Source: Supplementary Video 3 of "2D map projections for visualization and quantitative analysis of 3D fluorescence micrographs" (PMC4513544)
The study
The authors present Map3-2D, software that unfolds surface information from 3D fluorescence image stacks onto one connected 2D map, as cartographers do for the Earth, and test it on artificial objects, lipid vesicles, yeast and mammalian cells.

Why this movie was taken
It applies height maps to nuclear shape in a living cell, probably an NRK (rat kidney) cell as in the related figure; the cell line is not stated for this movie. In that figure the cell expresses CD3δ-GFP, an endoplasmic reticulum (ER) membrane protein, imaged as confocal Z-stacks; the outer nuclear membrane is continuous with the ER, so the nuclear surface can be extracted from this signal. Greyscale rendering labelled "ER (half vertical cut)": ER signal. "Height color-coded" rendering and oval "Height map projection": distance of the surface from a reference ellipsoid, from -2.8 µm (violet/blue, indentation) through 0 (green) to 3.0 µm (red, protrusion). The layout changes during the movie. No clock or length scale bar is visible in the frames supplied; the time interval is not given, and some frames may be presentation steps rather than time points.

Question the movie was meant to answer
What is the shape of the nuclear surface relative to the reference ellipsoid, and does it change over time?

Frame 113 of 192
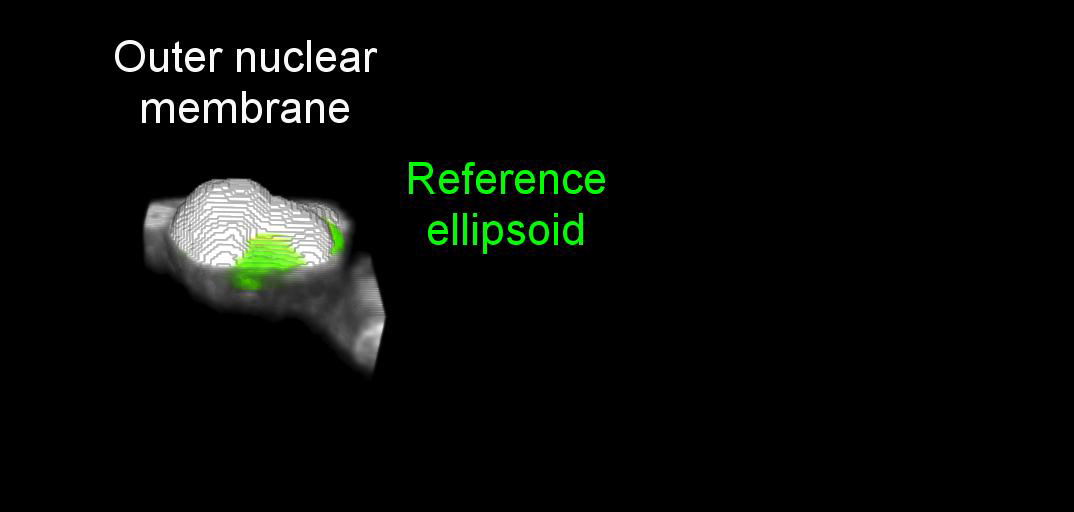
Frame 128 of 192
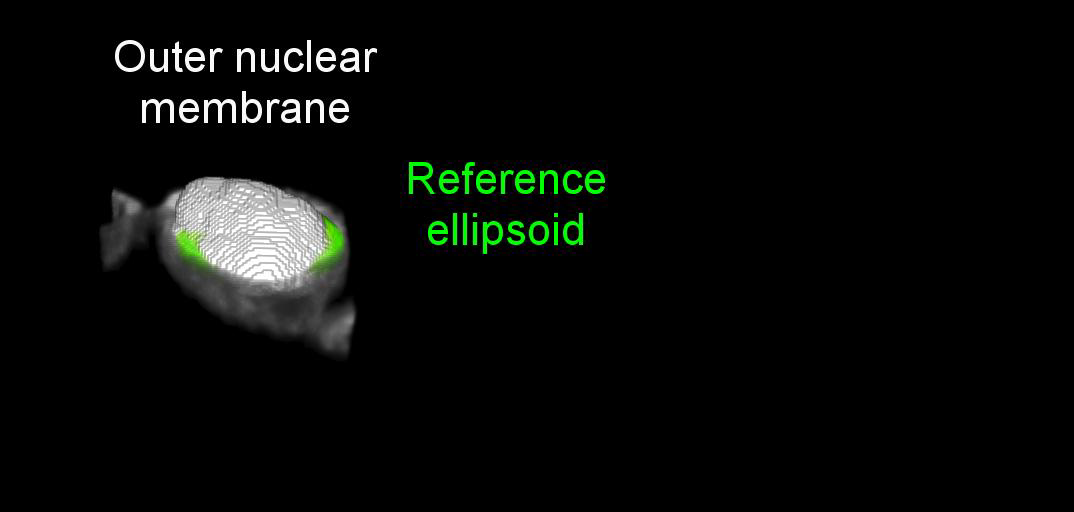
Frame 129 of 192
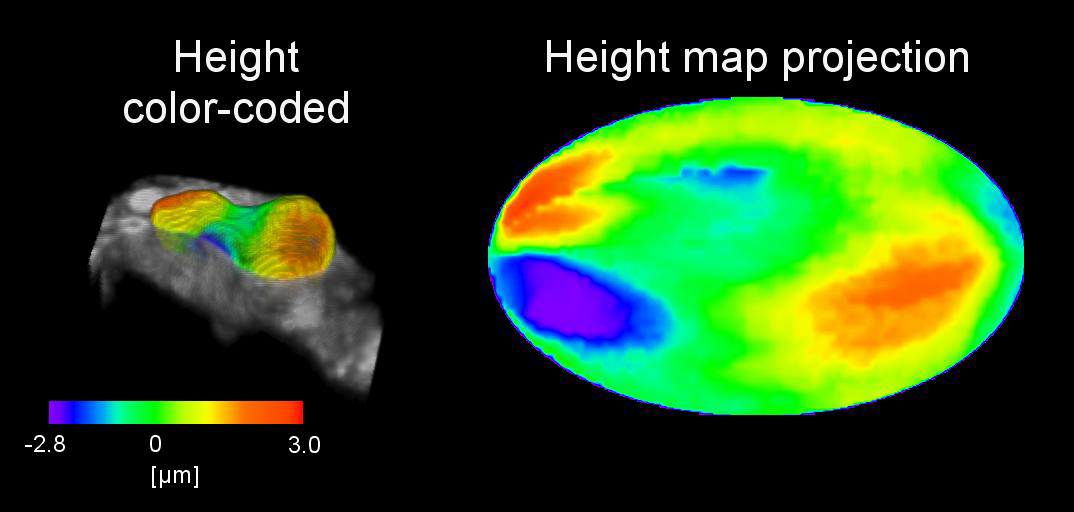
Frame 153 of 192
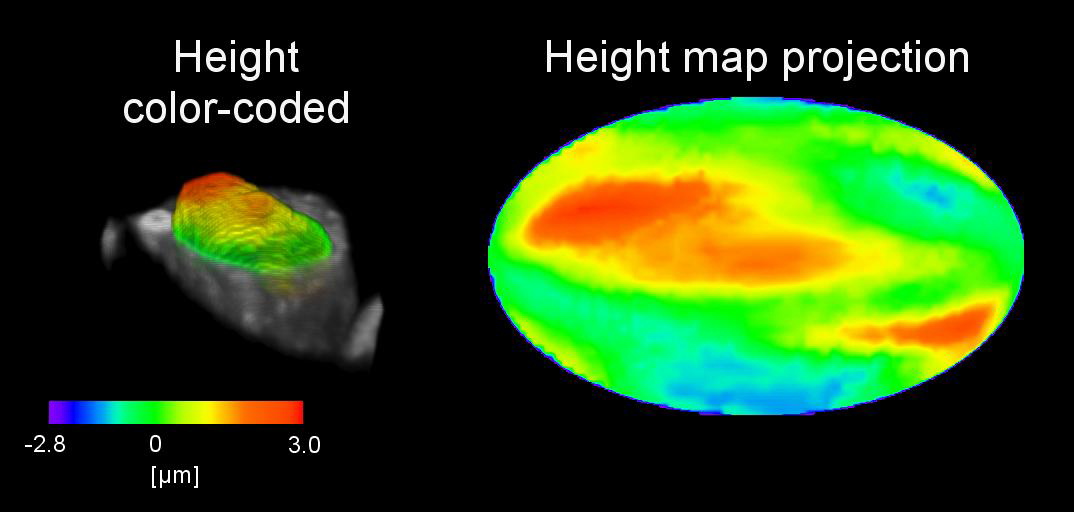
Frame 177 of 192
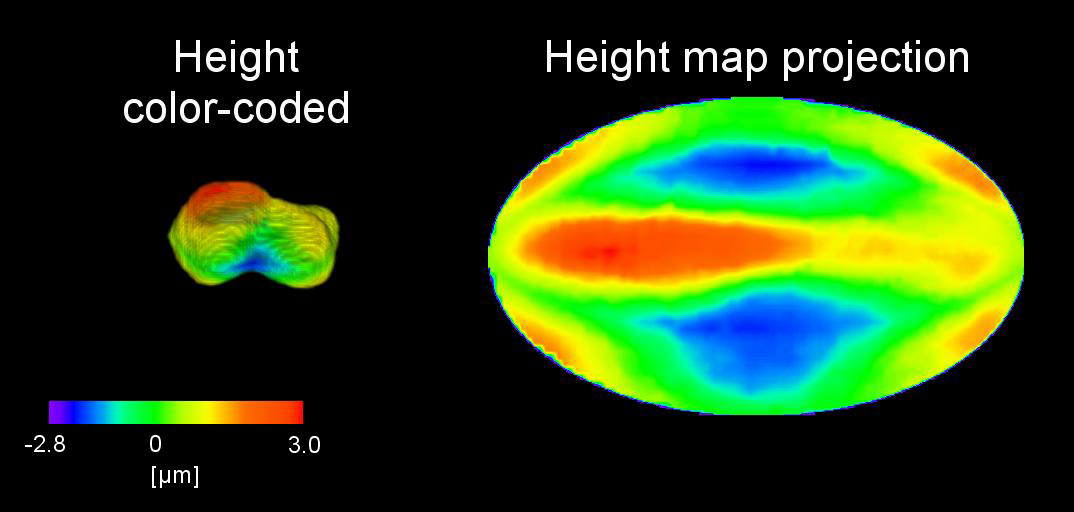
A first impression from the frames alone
One nuclear groove fills within a single time step while its partner stays deep. Seen: at the waist (frame 177, replay of 145) two deep grooves face each other across a ridge. By frames 148 and 181 the flank groove is almost gone while the opposite groove remains deep. The frame-by-frame notes put the filling at 146-147, from about -2 to -0.5 µm, with the partner persisting about three frames longer. Established: lamina and chromatin resist deformation and can restore curvature when a load is removed. Inference: a rigid turn or whole-nucleus swelling should alter both grooves together, so this one-sided recovery suggests sudden release of a local load, such as a detaching actin or microtubule bundle or a displaced organelle. The apparent speed depends on an unstated interval.

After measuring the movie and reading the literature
A nuclear groove shifts; local release not shown
In one step of one cell, a groove on the front of the nucleus moves and spreads while a groove on the back stays, but most of the nucleus changes shape at the same step and no time interval is given, so a sudden local mechanical release cannot be claimed.

The key tests of a sudden local release, namely the time interval, force or cytoskeleton imaging and raw stacks, cannot be run here. What follows concerns one event in one cell.

The nucleus is a waisted body measured against a reference ellipsoid. At frames 145-146 two hollows face each other across a ridge. By frame 147 the front one has left its former place and the back one remains: front mean -1.58 to -0.56 um, back -1.22 to -1.31. The notch also goes in the 3D render and, by eye, in the ER section. It is the largest front filling step of 31. Frames 177-181 replay the same maps and add nothing.

The change is not confined to the groove. The front box holds 23% of the squared change on 8% of the area, so 77% lies elsewhere. Filling that groove alone would give a surface difference of 0.26 um, against about 0.59 observed. The southern negative height falls by only a quarter, while its centroid moves to the front pole and beyond. The hollow therefore mostly shifts and spreads, and the ER image of the whole cell also changes strongly at this step. Large steps are common: 6 of 31 exceed 0.5 um, and four are one-sided, two opening and two filling. The back hollow itself appeared in one step.

The claim that a rigid turn must alter both grooves fails in principle. With the flat axis at longitude +-90, rigid alignment predicts +0.43 to +0.47 front and -0.14 to -0.29 back, under half of the front change. Results against my reading must be stated. With the flat axis at longitude 0, which Fig. 3b makes possible, rigid motion predicts only +0.25 front and is not one-sided, and the step then ranks first or second of 31 after alignment. Real deformation thus dominates in either case.

The depth readings are uncertain. Minima stay near -2.1 to -2.2 um at latitude -36 in 11 of 32 time points and at +42 in 7. A rim-depth cap in simulation is one possible reason, but it depends on orientation and does not explain the latitudes. ER frames 15 and 16 are identical although their maps differ, and in ER frame 18 the nucleus meets the volume border, so a stack fault may contribute.

The paper shows the movie without discussing the event. Local nuclear reshaping with cell-boundary motion is known, and elastic recovery on load removal is questioned there. Seen: one-sided groove relocation, once. Untested: cause, mechanism and speed.

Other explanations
1. Sudden release of a local load (first reader). For: one-sided in the boxes, front box enriched about threefold for change, notch loss seen in render and ER section, largest fill of 31. Against: most change lies elsewhere, the hollow moves rather than disappears, one-sided steps occur in both directions (2 opening, 2 filling), no interval or force channel. About 8%.
2. Pure rigid turn or drift. For: 25-46% of the front change is predicted by alignment, depending on orientation. Against: residual 0.44-0.50 um versus 0.11 for a rigid control; l=0,1 terms explain 31%. About 4% as sole cause.
3. Pure mapping artefact. For: pinned minima, horizontal tears at 144 and 148; simulated rim grooves reach a depth cap with empty bins, which the software interpolates. Against: the cap model assumes lon 0 is the rim, which is unverified, and it does not reproduce the pinned latitudes; render and ER section show the notch going. About 6%.
4. Registration, clipping or sequence fault near t17-18. For: the nuclear section reaches the left border in ER frame 18; ER frames 15 and 16 are pixel-identical while maps 143 and 144 differ by 14.3. Against: t17 and t18 agree with each other. About 7% as sole cause; may contribute.
5. Other or unresolved: about 5%.

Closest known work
Nearest opened: PMC8730821 (passages read). Same: nuclear surfaces reshape locally with nearby moving cell boundaries, at constant volume with excess lamina area, and shapes need not relax elastically when cytoskeletal load is removed. Differs: spreading and migrating cells, no paired grooves. Left as new: only that one of two facing grooves changes position in one step, n=1, cause unknown.
PMC10338514 (opened, a check, passages read): reversible localized inward deformations in G2/prophase, linked to chromatin and observed away from centrosomes and microtubule bundles. Same: local inward deformations come and go. Differs: fast imaging of contours, cell-cycle stage known.
PMC9376816 and PMC10308086: title and opening only; deep local invaginations around obstacles, and nuclear shape set by excess lamina area. No other hit's title or opening reports this event.

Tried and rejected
ER watershed segmentation: many bad outlines (including t17, t18, t24, t26), not relied on. Low-order fit: l=0,1 explain 31%, with quadratic terms 42%; a purely rigid account fails. 177-181 as a repeat: rejected, a replay. S1/S2 as controls: spheres cannot test deep grooves of a flattened nucleus; S4/S5 hold no heights. Rim-cap simulation: gives a cap near 2.2-2.6 um and empty bins, not the pinned latitudes, and depends on an unverified orientation. ICP controls: known rigid move recovered (0.39 -> 0.11, 5.8 degrees for 6 applied), local fill left in place (0.26 -> 0.26). My earlier statement that the step is ordinary after alignment: narrowed, since it fails when the flat axis is at lon 0 (rank 1-2 of 31).

